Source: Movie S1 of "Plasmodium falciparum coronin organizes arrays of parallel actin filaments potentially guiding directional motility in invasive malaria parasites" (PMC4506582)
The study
The authors ask whether the malaria parasite's coronin-like protein, using its N-terminal beta-propeller part (PfCor-N), interacts with actin filaments and affects their arrangement. They use purified proteins in vitro and, separately, locate the protein in parasites.

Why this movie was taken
It is the actin-only control for similar movies with PfCor-N or the known bundling protein fimbrin added. No cells are present. Purified rabbit skeletal muscle actin, part of it labelled with Oregon Green (about 33%; 1.5 µM total actin in the methods, 2 µM plus 1 µM labelled in the figure legend), was mixed with polymerization buffer containing methylcellulose, loaded at once into a flow chamber and imaged by TIRF, which lights only a thin layer near the glass. Grey-white signal is labelled actin. Single panel, marked "Actin alone". The printed clock runs from 00:00 to 07:20 (apparently min:s) over 45 frames, about 10 s apart; the methods say 15 s. Scale bar 5 µm.

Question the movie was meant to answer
How does actin assemble over time with no other protein added, and how are any filaments arranged relative to each other?

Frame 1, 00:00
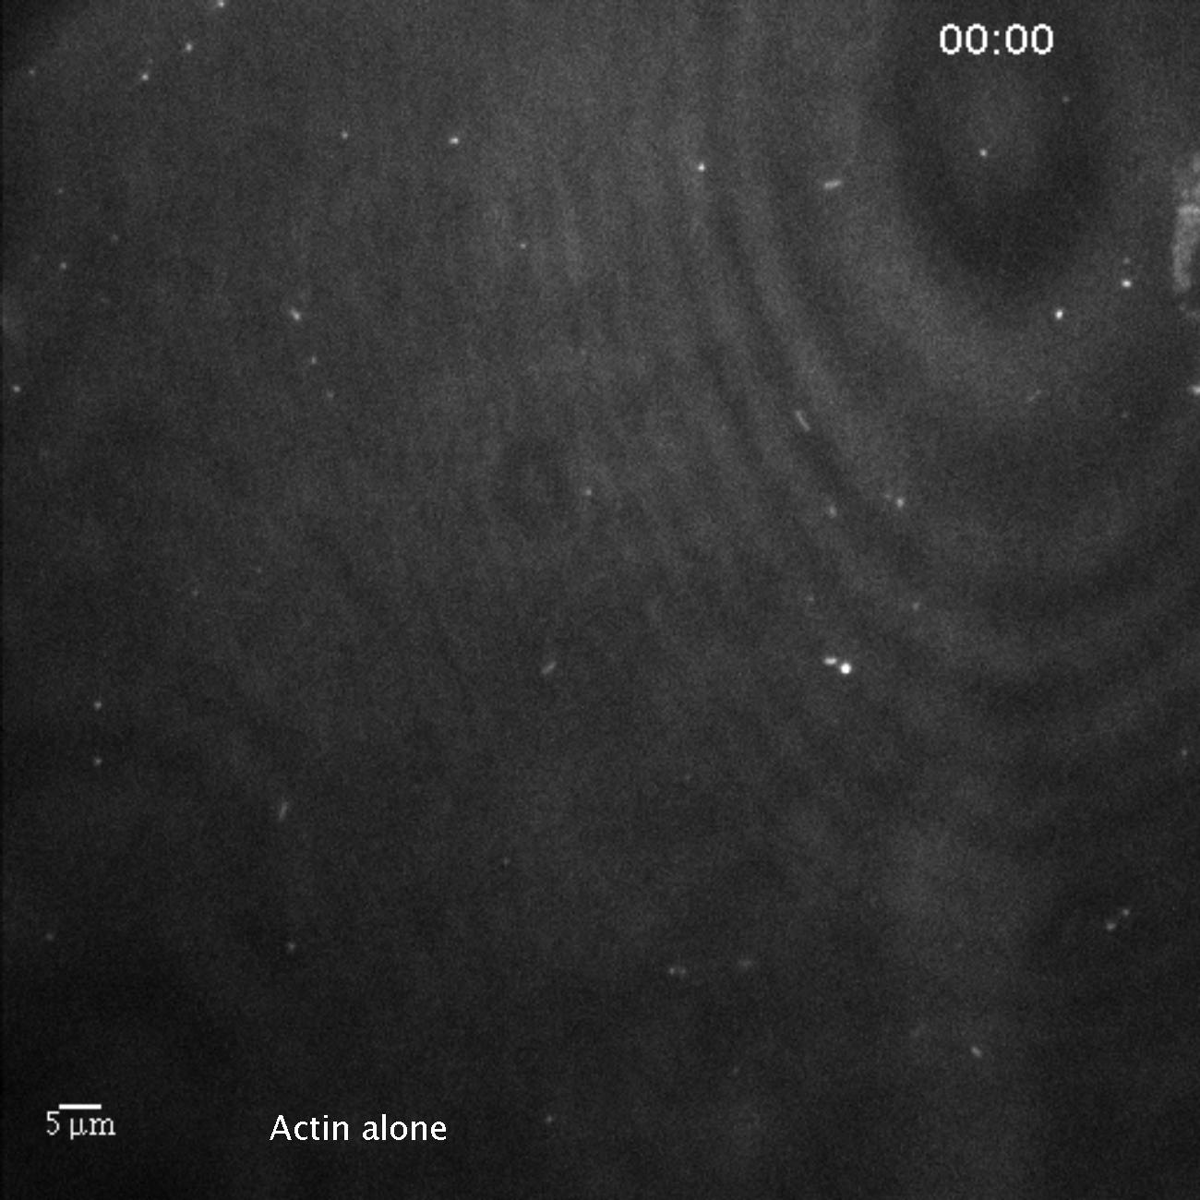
Purified muscle actin is just starting to polymerize, with no cell and no partner protein to guide it. In polymerization buffer, ATP-actin monomers bind salt and magnesium and become able to assemble. From other work, dimers and trimers fall apart easily, so nucleation is slow; once a nucleus survives, it elongates steadily, mostly at the barbed end, until free monomer falls toward the critical concentration. Methylcellulose crowds filaments down against the glass, where the thin TIRF layer can detect them. It can also push filaments side by side at higher concentrations, which is why this actin-only control matters: any bundling credited to PfCor-N or fimbrin must exceed what actin does here.

At this moment most actin is probably still monomeric, contributing only diffuse haze because single subunits diffuse too fast to resolve; the broad curved bands are illumination interference, not actin bundles. A few short rods, roughly 1–2 µm long, lie far apart and point in different directions, so some filaments have already nucleated and grown, presumably between mixing and the first exposure. The scattered dots could be very short filaments, or small aggregates stuck to the glass; only elongation will tell them apart. No filaments are visibly bundled or networked yet.

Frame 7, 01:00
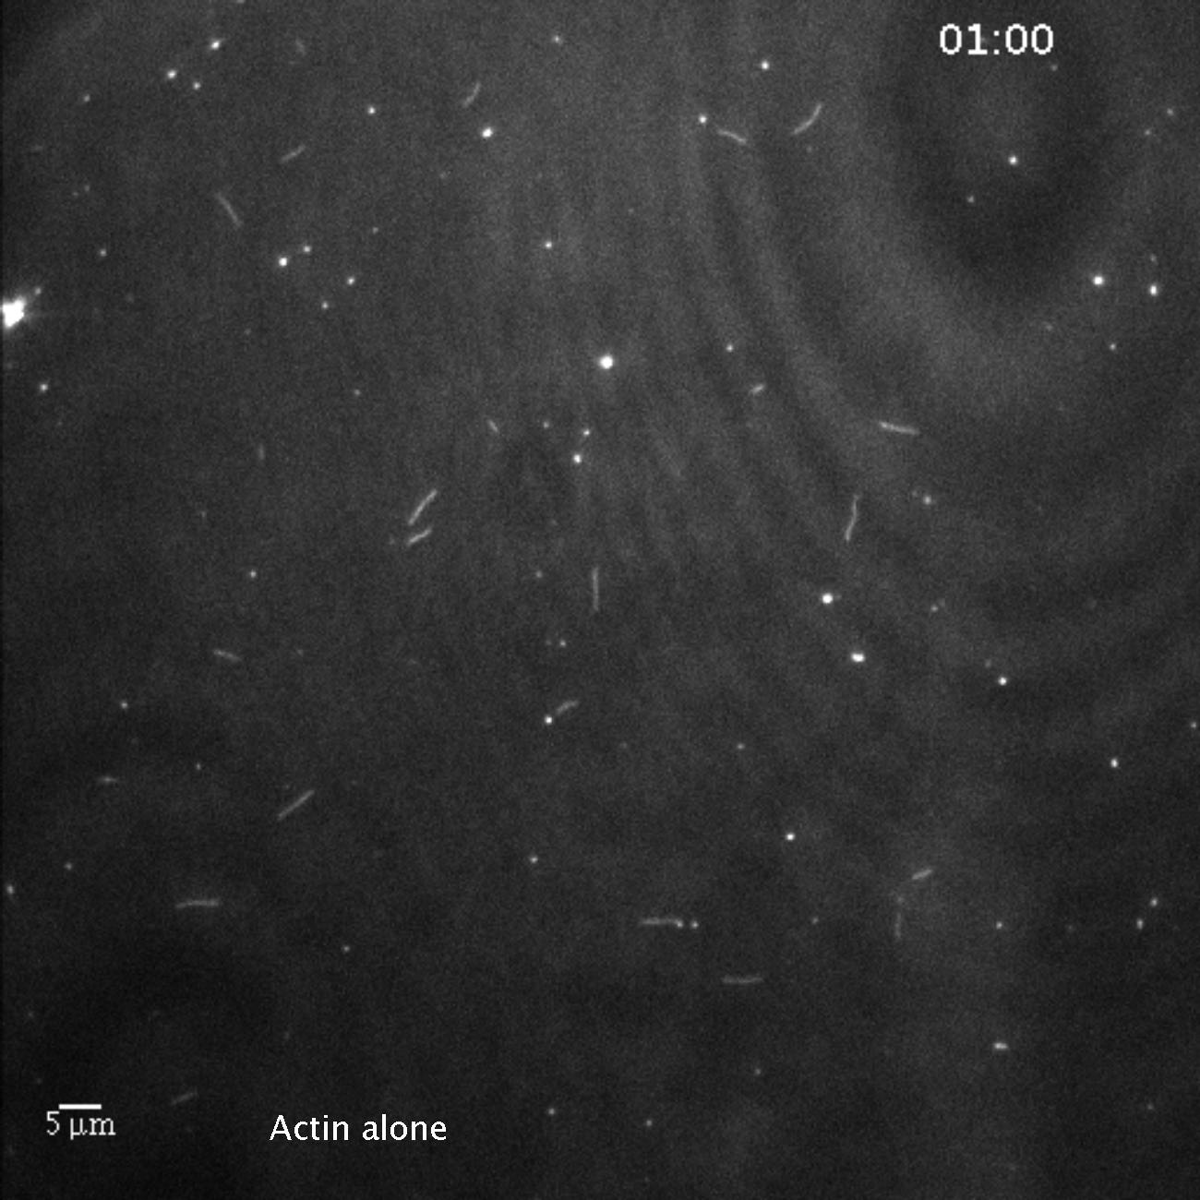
Actin is now elongating while new filaments keep appearing. Over the minute, the filament count rises from a handful to about twenty, and the longest go from about 2 µm to about 5 µm. If these are typical, the gain of roughly 3 µm/min is about 18 subunits per second, near the known barbed-end rate at 1.5 µM ATP-actin. That is only a population estimate, because filaments shift and rotate between exposures and few can be followed with certainty. New arrivals may have nucleated here or grown in solution before settling into the TIRF layer.

This mobility suggests that methylcellulose confines filaments near the glass without pinning them. They still point in many directions; one neighbouring pair lies nearly parallel but visibly apart, so it is not evidence of bundling. Many dots stay compact while rods lengthen, which favours aggregates over short growing filaments for those dots; the very bright body that arrived abruptly is probably a large aggregate too.

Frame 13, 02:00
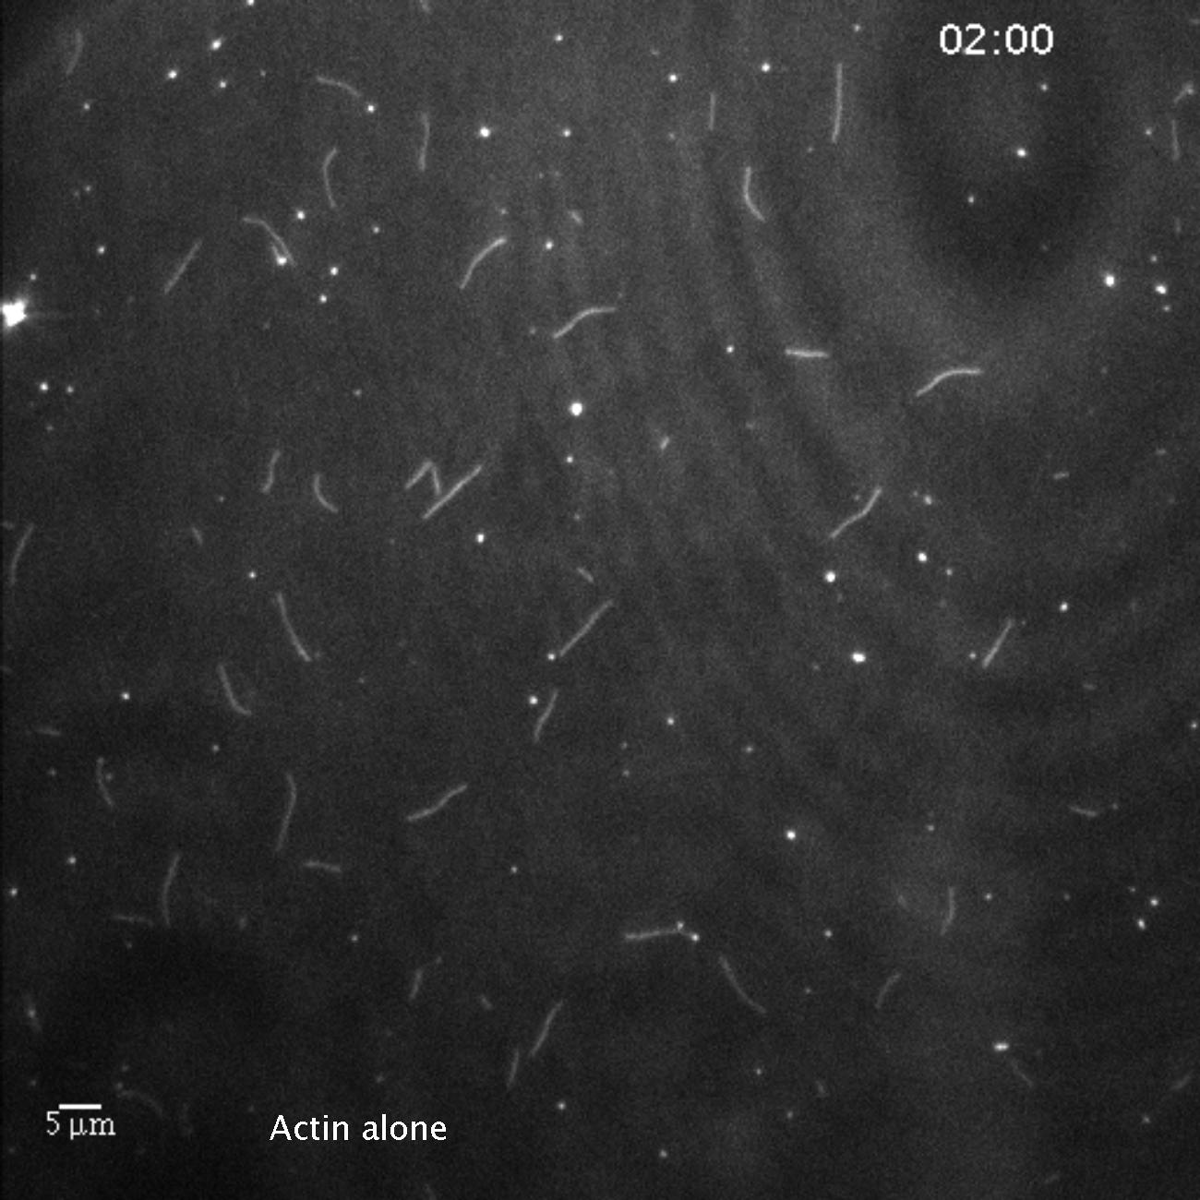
Actin is still elongating steadily, and more filaments are reaching the glass: the count roughly doubles to about forty and the longest are now about 10 µm. Two filaments that can be followed despite rotating each grew at about 4–4.5 µm/min, or roughly 25–28 subunits per second by the printed clock. Individual filaments thus grow at least as fast as the earlier population estimate, and nothing shows slowing, so monomer is probably still well above the critical concentration.

Some arrivals did not nucleate here. A roughly 5 µm filament appears right of centre between successive exposures, far too long to have grown in that time, so it probably settled from solution.

The longer filaments now bend and straighten as they move, as expected of single actin filaments, whose persistence length is about 10 µm in other work. The earlier near-parallel pair has not zipped together: with a third filament, its members now meet at angles. Crowding brings filaments into contact, but no lasting side-by-side alignment is visible yet.

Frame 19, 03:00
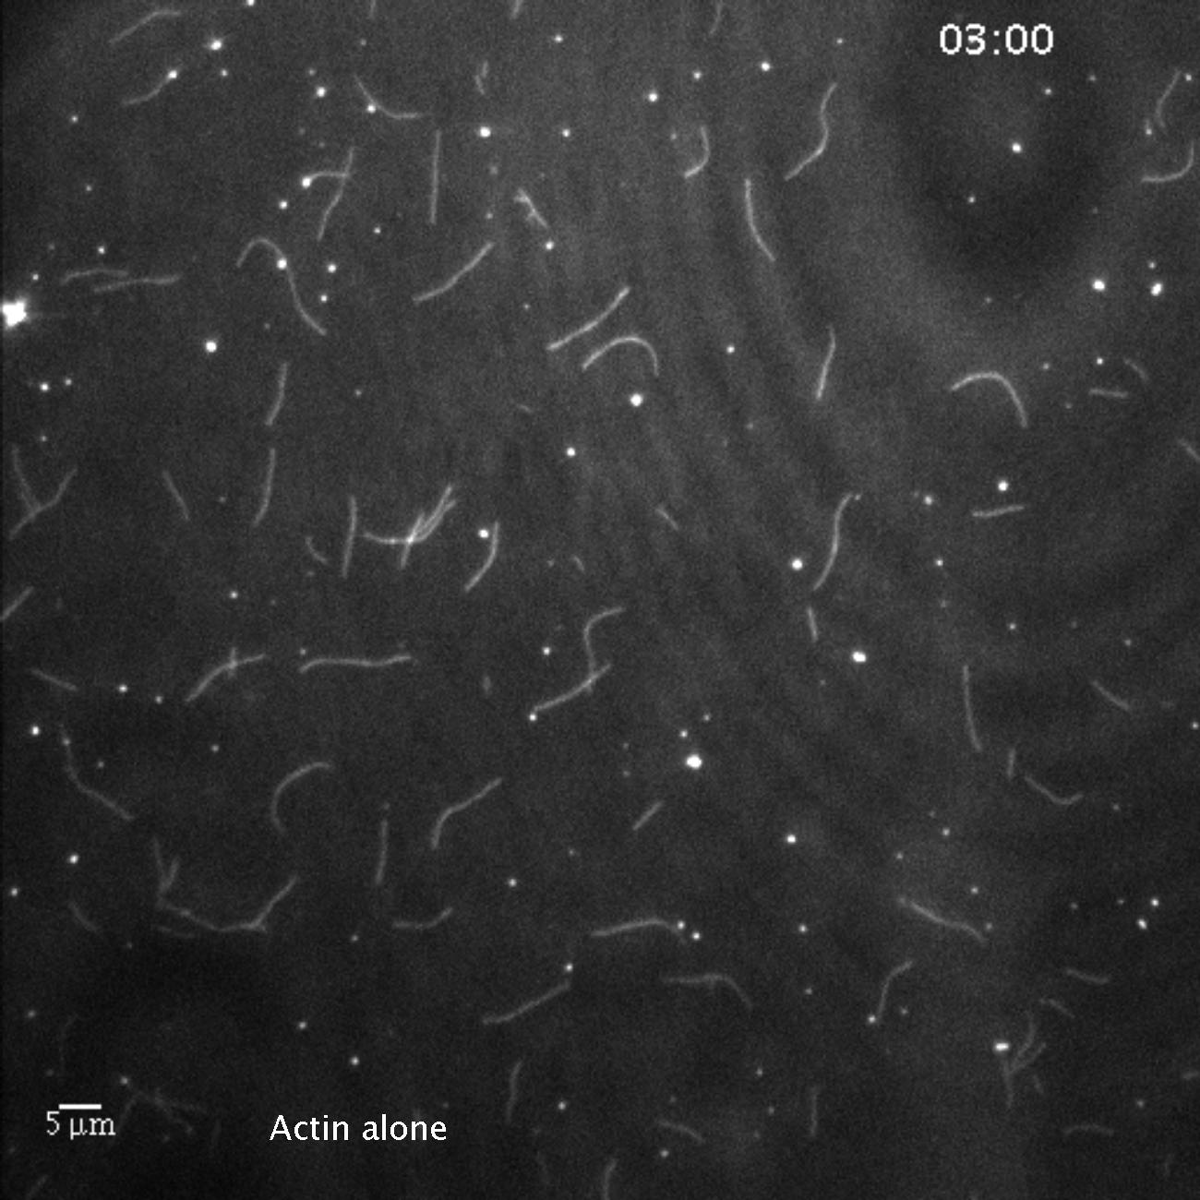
Actin is still polymerizing without visible slowing. Filaments that can be followed through their rotations gained mostly 3.5–4.5 µm this minute, or about 21–28 subunits per second by the printed clock, and the longest now exceed 13 µm. That matches the previous minute's rate, so free monomer is probably still plentiful. The absolute value is less certain: 15 s intervals would cut it by a third.

The filament count rises from about forty to roughly sixty or seventy. Settling still contributes, because a curved, roughly 10 µm filament appears abruptly beside an established one.

The central cluster tests for bundling. Its three or more filaments overlap, splay into a fan of separate strands, then cross again. The brightest spots lie where they cross, consistent with added fluorescence. These contacts look reversible, as expected when crowding confines mobile filaments but nothing crosslinks them. Longer filaments also bend more obviously and cross more often elsewhere, still without stable parallel alignment.

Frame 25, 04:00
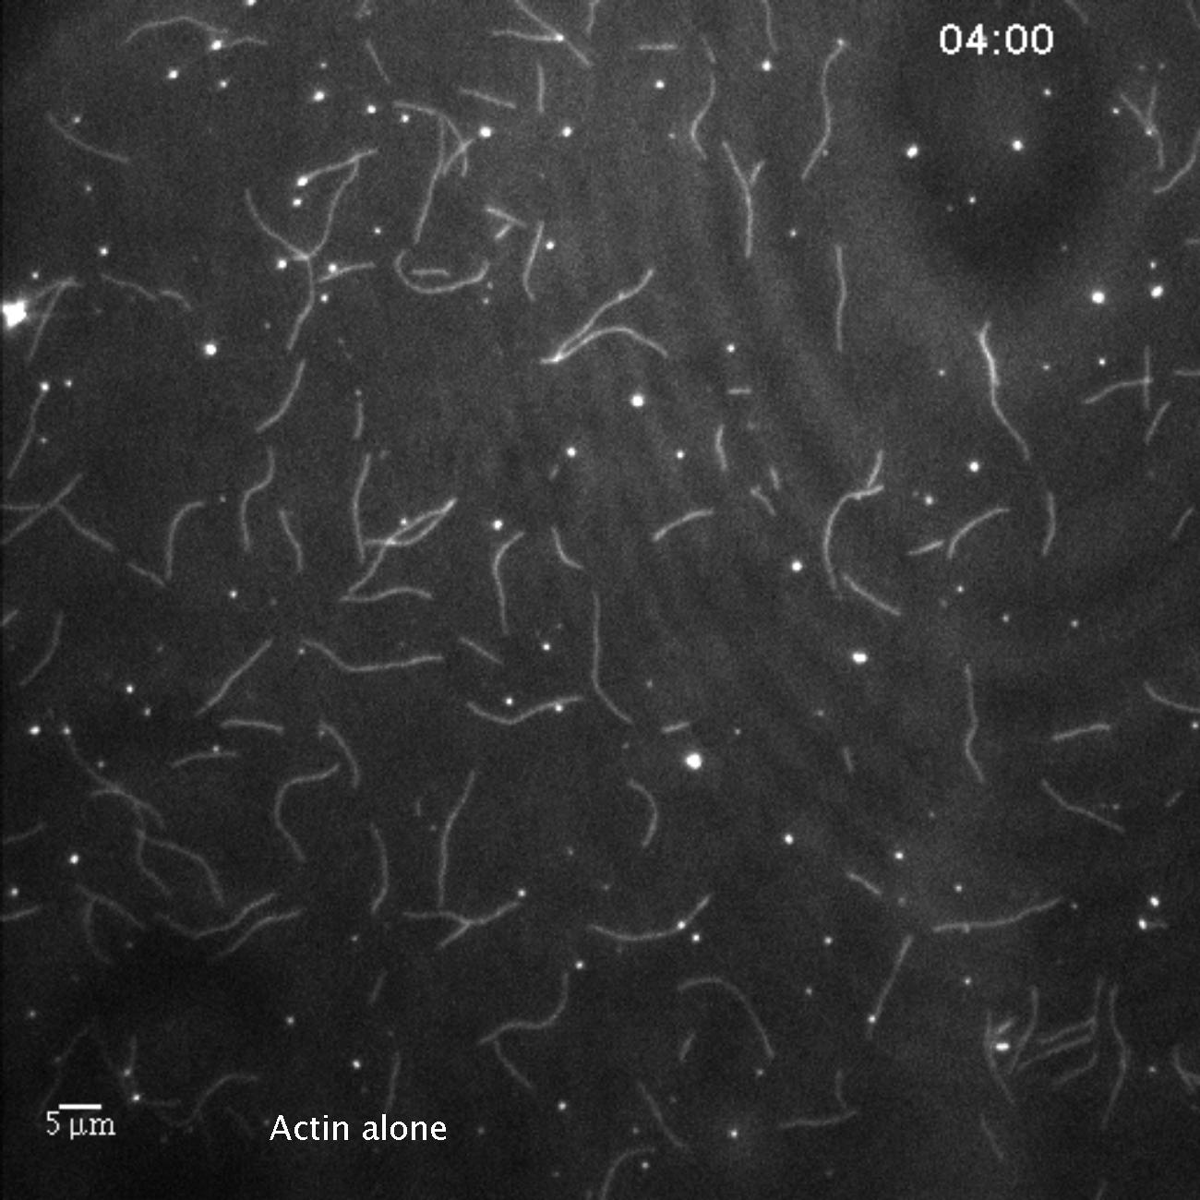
Actin is still in steady elongation, and its longer filaments now meet often enough to test whether contact leads to bundling. Filaments that can be followed gained roughly 4–5 µm this minute, about 25–30 subunits per second by the printed clock, and the longest reach about 18 µm. Monomer is therefore not visibly limiting. Short rods also keep appearing in open areas, through new nucleation or settling.

In the central cluster, filaments align into what looks like one brighter strand, reopen within about 10 s, align again, then separate into a crossed loop. To its upper right, two growing neighbours bring their ends together and have stayed in contact for the last 20 s, but their far arms remain splayed. Brief side-by-side alignment therefore does occur with actin alone, probably through methylcellulose crowding, but so far it has not spread.

New Y shapes are probably overlaps: one forms when a second short filament appears against an established one, and no branching protein was added.

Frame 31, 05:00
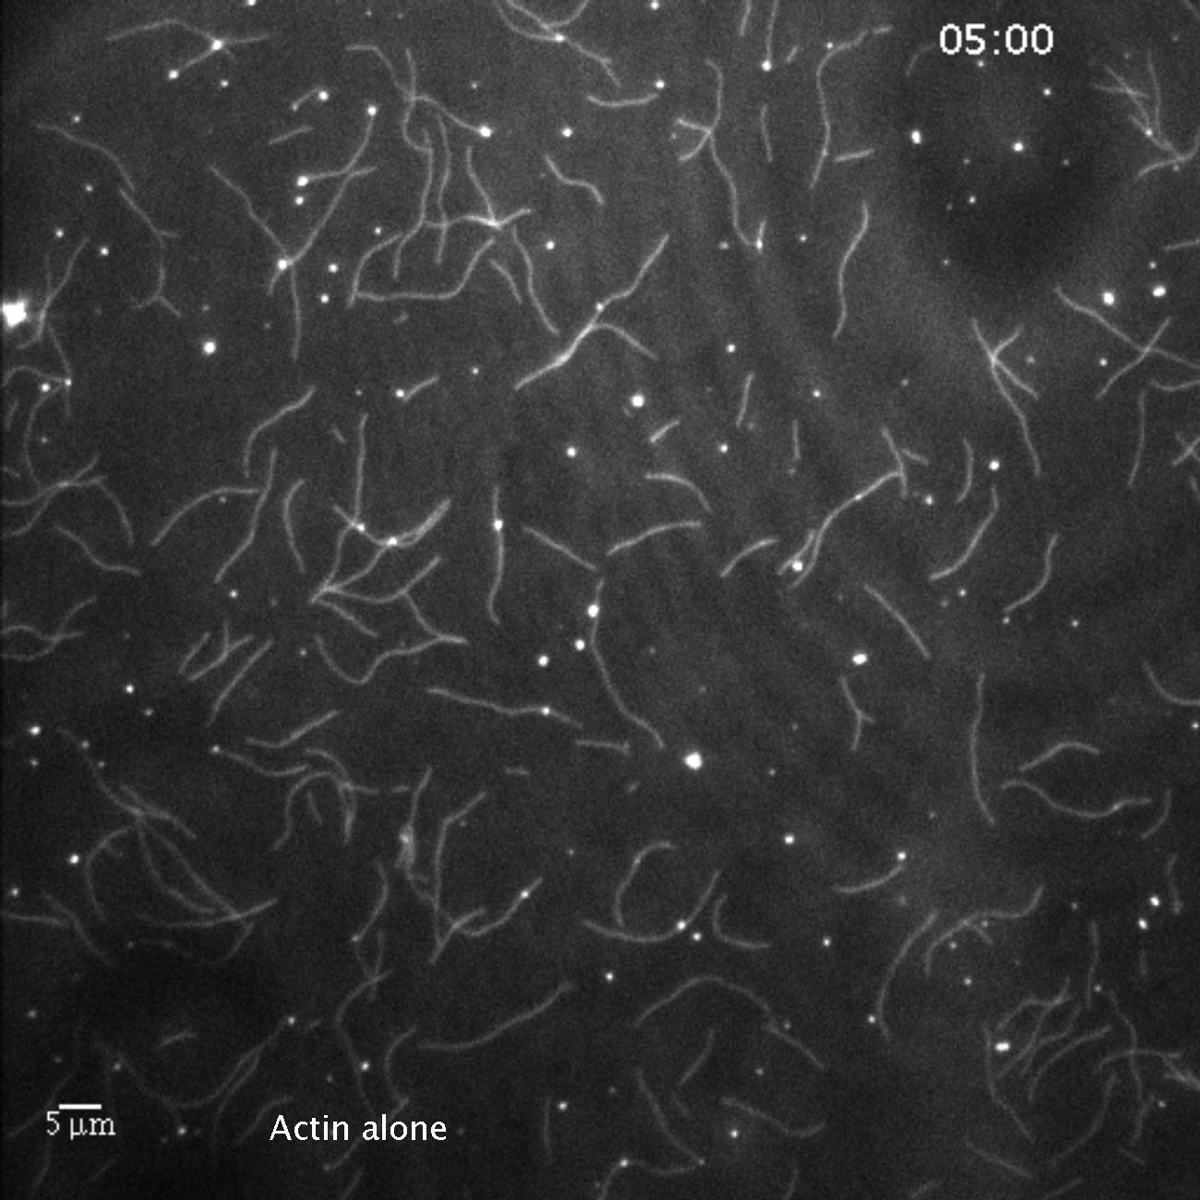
Actin is still elongating at nearly the same rate, but filaments are now long and dense enough that contacts are becoming a loose, overlapping mesh. Filaments that can be followed gained about 3.5–4.5 µm, roughly 22–28 subunits per second by the printed clock, and the longest reach just over 20 µm. Monomer depletion is therefore not yet evident. Short filaments also keep appearing.

The splayed pair above centre stays in contact through this whole minute. Its strands partly reopen, then close over a longer, brighter stretch, while the far arms still diverge. Crowding by methylcellulose probably holds them together, so actin alone can make local, fairly lasting alignment. Elsewhere, a bright segment on the right opens into crossing filaments, showing that such alignment can reverse.

In the upper-left mesh, filaments mostly cross at angles and brighten at overlaps. This looks like crowding, not the spreading parallel bundling expected of a crosslinker.

